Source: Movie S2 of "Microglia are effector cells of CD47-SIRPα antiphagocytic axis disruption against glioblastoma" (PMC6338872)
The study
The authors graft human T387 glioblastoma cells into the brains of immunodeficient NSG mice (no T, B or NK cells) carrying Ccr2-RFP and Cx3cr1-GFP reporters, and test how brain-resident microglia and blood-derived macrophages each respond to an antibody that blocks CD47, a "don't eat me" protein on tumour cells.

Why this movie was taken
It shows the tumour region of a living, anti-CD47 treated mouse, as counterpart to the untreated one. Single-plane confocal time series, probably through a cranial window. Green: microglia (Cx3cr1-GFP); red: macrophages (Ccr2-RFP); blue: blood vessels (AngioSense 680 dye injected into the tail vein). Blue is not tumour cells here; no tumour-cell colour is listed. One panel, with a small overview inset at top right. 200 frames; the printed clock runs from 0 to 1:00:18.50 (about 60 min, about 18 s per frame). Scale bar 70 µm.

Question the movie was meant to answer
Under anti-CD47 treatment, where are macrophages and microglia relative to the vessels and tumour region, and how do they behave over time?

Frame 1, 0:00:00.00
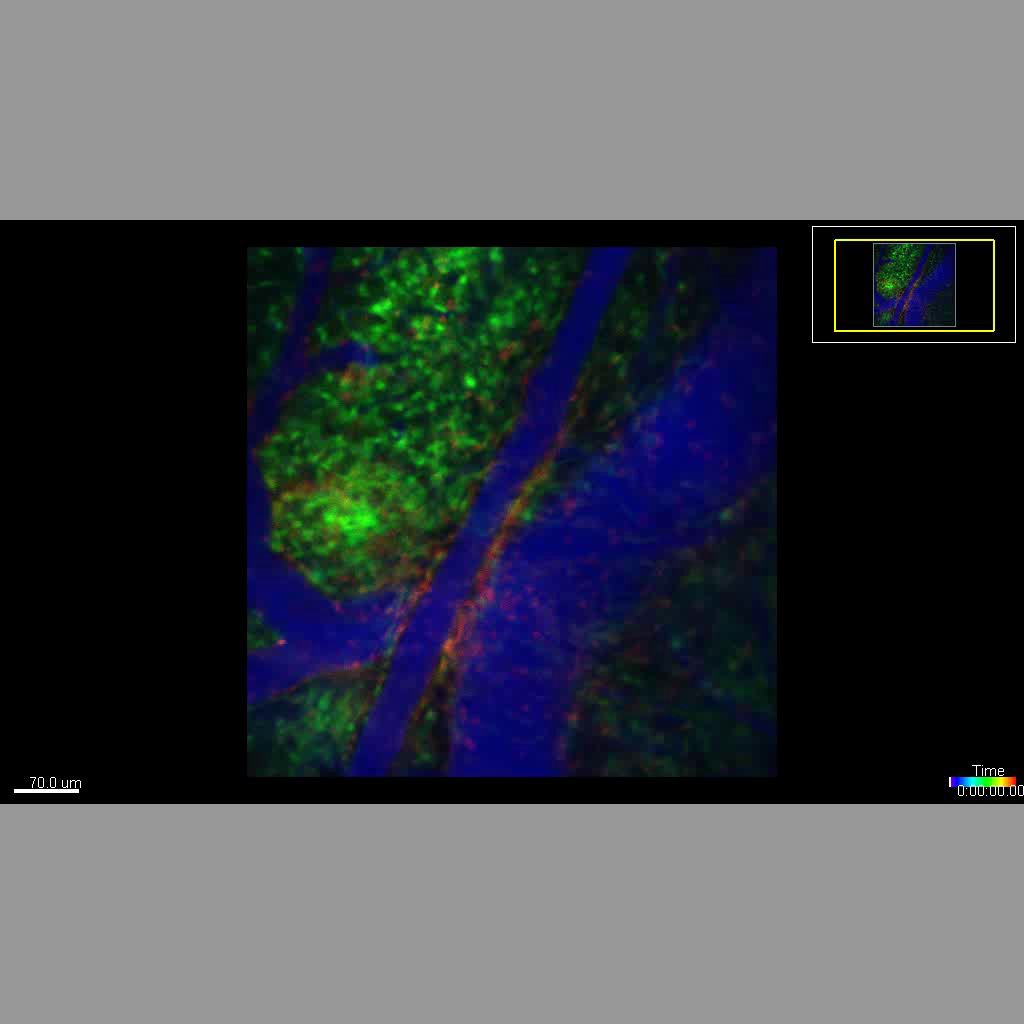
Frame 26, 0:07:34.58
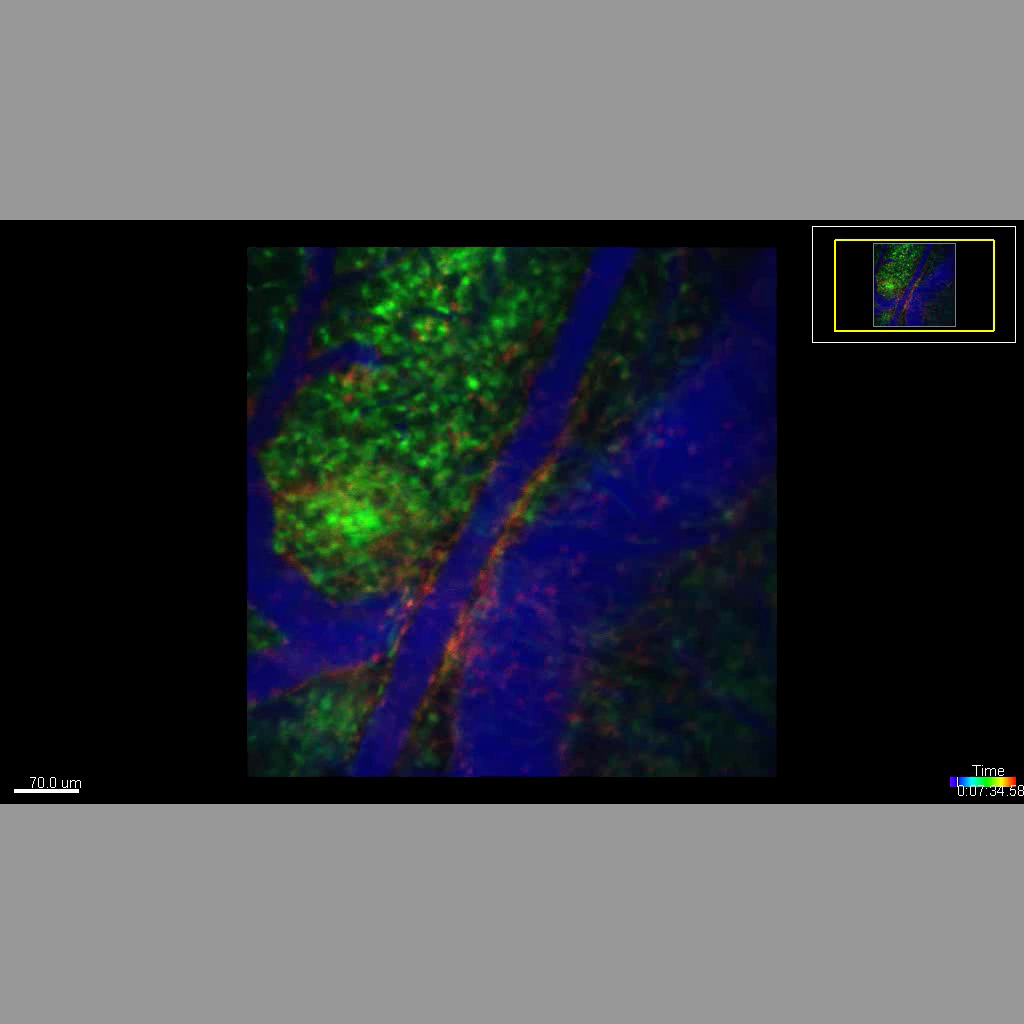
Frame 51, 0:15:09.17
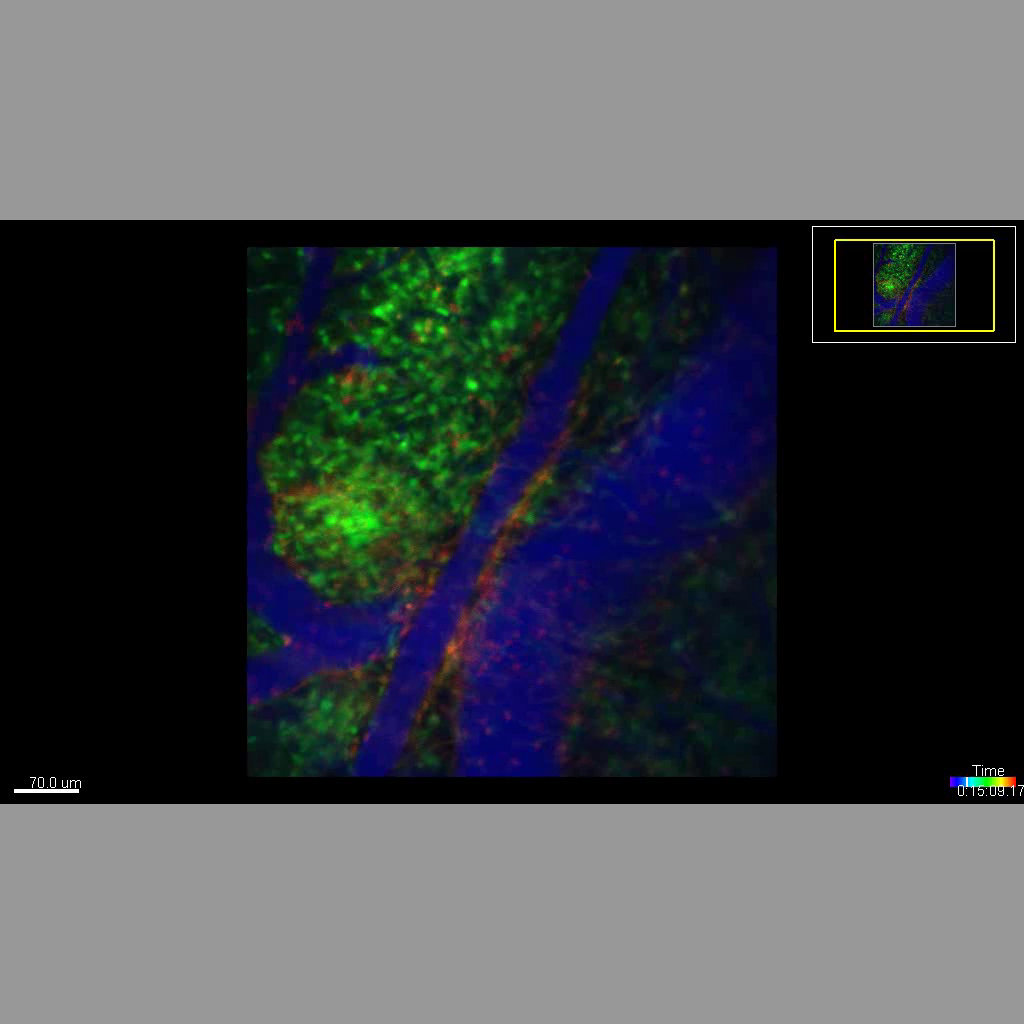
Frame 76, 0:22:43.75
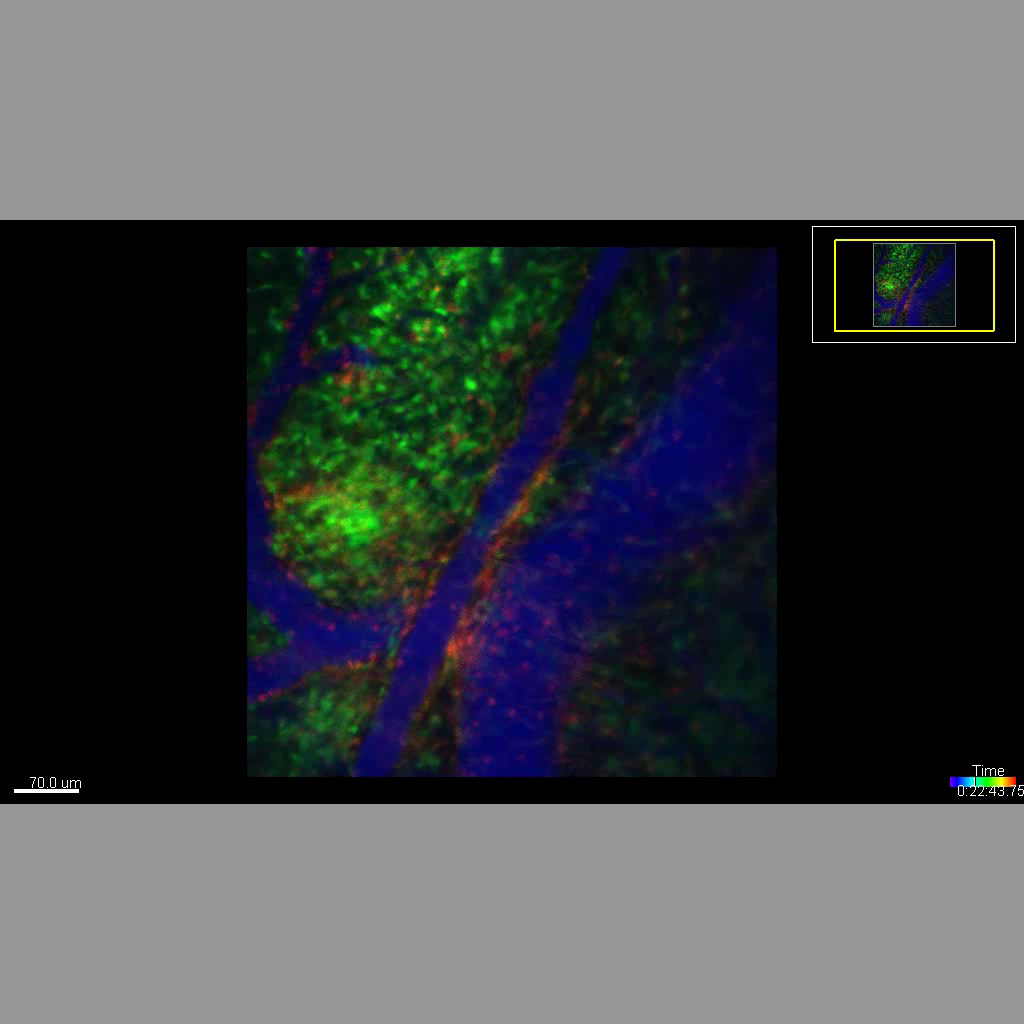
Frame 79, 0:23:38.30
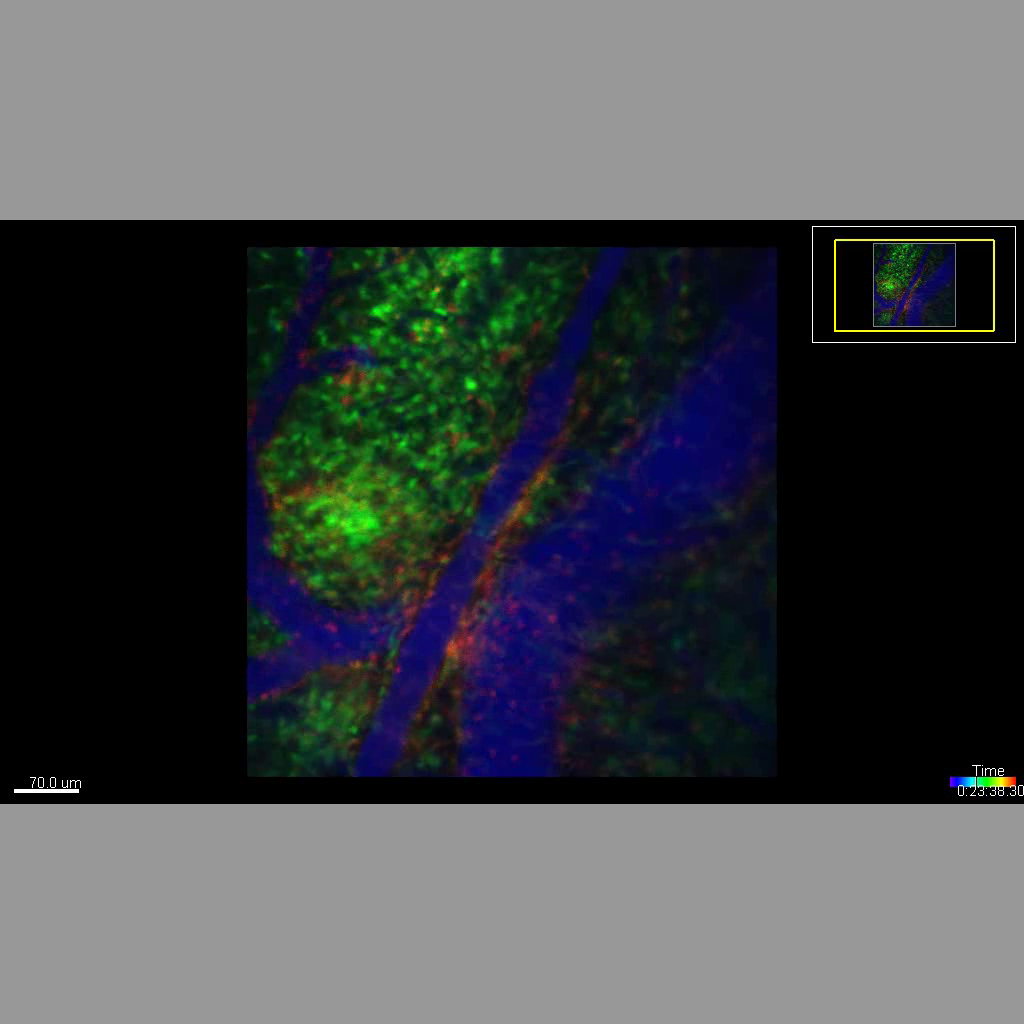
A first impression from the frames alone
Ccr2-RFP monocytes crawl slowly and in one direction through a probable venous tree, while the adjoining straight vessel carries few, apparently moving the other way. Seen: in the notes' tracking, moving Ccr2-RFP spots advance about 4 to 7 µm per minute, nearly parallel to the walls. They pass from the upper branch and narrow vessel into the lower branch, and from the lower part of the broad vessel into its upper arm. The straight vessel's lumen is nearly free of spots, and the few followed there go toward its lower end. Established: patrolling monocytes in other venules move at about 9 to 17 µm per minute with little downstream bias [PMC5742122], whereas these cells are Ccr2-high and show little Cx3cr1-GFP. Inference: classical monocytes in tumour-associated veins may use a slower, flow-biased or endothelium-guided crawl that resembles neither free flow nor patrolling. Opposite directions in the straight vessel would fit an artery beside veins. Flow is not measured, and some cells could lie just outside the wall.

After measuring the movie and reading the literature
Monocytes creep one way down tumour-region brain veins
In one treated mouse with a human glioma, 256 of 277 tracked movements of red-labelled (Ccr2) blood monocytes inside a branching brain vessel tree crept at about 5 µm per minute toward where the vessels join and widen, which is probably, but not proven to be, with the blood flow.

Red monocytes in this movie really do creep, and in a striking order. After brain motion was removed, tracking found 331 tracks that moved more than 15 µm, against 15 to 19 on shuffled frames. Most lie inside dyed vessels (282 of 331), moving at about 5 µm per minute. Kymographs show parallel slanted streaks.

What has not been tested comes first: flow, position inside or outside the wall, vessel type and cell subset. The cells were not followed under the straight vessel either: no track spans that crossing.

Counted once each, 256 of 277 tracks go toward where the vessels join, 10 go back and 11 are neutral. Snapshots, in which no cell can count twice, agree: 170 forward and 6 back over four frames. But this describes cells that travel. Of all longer tracks in these vessels, 196 of 389 advance, 17 go back and 176 do neither, and moving three-minute steps are 75 to 94% forward.

One route in the first reading is wrong. Cells do not leave by the lower branch; 43 of 49 tracks there move toward the junction with the narrow vessel. Tributaries converge, and so do the cells. Converging vessels are usually veins, so the crawl is probably downstream. The straight vessel has only three or four clear cells, going toward its lower end; they may lie outside its wall.

The untreated mouse matters most as a check. Its red cells crawl at the same speed (5.2 µm per minute), so CD47 blockade is not needed for crawling. Yet they split 19 toward the trunk and 15 away, with bias only in the trunk itself (8 to 1). The near-uniform direction therefore rests on one mouse. Treatment, vessel shape or chance could explain the difference.

The source paper reports none of this in the passages and figures examined. Its caption points to active extravasation. I found no exit beyond 5 µm among 284 tracks starting inside; other mask settings gave one or two beyond 10 µm. Slow or out-of-plane exits would be missed.

The nearest opened paper shows monocytes crawling mostly with the bloodstream in spinal-cord vessels, with 20 to 35% against. Slow crawling is published too. What is left is the cell type, the glioma setting and the strength of the bias in one animal: a well-measured new case of a known kind.

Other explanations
1. Cells just outside the wall (about 20%). For: single plane; bright red sheath beside the straight vessel. Against: streams span the dyed width and follow the branches. The 3-4 straight-vessel cells could well be perivascular.
2. Cells crawl upstream in arterial vessels (about 8%). For: flow unmeasured; T cells can crawl upstream. Against: many adherent cells and wide joining branches suggest veins.
3. Sluggish blood carrying cells (about 5%). For: flow unmeasured. Against: differing speeds within a vessel, weaving, 10 reverse tracks.
4. Drift (<2%). Against: different directions in the same frames, static spots, shuffled null.
5. Fast cells strobed by slow sampling (<2%). Against: identities persist over tens of frames, with pauses.
6. Anti-CD47 strengthens the bias: cannot tell. 256/10 against 19/15 (nominal Fisher p=4e-10), but track fragments, one mouse each, different thresholds and vessel shapes. The earlier test printed in a check mixed two counts and its label (260 vs 9) was wrong; it is replaced by this one.

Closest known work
NEAREST: PMC5332504 (opened): Cx3cr1-GFP monocytes crawl inside spinal-cord vessels in EAE; about 20% against the bloodstream in CFA and pre-disease, about 35% at peak. Same: CNS, intraluminal, majority downstream. Left as new: Ccr2-RFP, GFP-low cells; glioma-region brain; about 96% (256 of 266 directed tracks) one way over joined vessels, in one mouse.
PMC5742122 (opened): patrolling (Ccr2-low) monocytes, 9-17 µm/min in venules regardless of flow; downstream bias only in arteries; neutrophils biased downstream.
PMC8485030 (opened): slower patrolling, 4.3 (tumour skin) and 6.4 (infected brain) µm/min.
PMC4102563 (opened): Ly6C-high monocytes adhere and roll (µm/s) in pial venules in cerebral malaria, extravasation not observed; no slow directed crawl in passages read.
PMC5741619 (abstract only): B cells go up flow on ICAM-1, adhere or go down flow on VCAM-1.
PMC13622649 (abstract only): leukocyte adhesion in leptomeningeal vessels after anti-amyloid antibody.

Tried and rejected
Rejected: drift; chance linking (15-19 against 331); exit by the lower branch (43 of 49 go the other way). 
Not supported: active extravasation (0-2 clear exits by mask choice); 'slower than patrolling'; continuity under the straight vessel by tracks (0 spanning). 
Non-classical identity is unlikely by GFP (7% of spot measurements had green above half of red), but display scaling limits this. Red in the microglial field rose only from 19.5 to 23.4, and in the dense cluster from 42.4 to 52.5; slight rises, not proof of influx or of its absence. 
Searches 18-20, 29-31, 35, 36, 38 found no report of directed Ccr2-RFP crawling in glioma vessels; closed papers were not searchable.

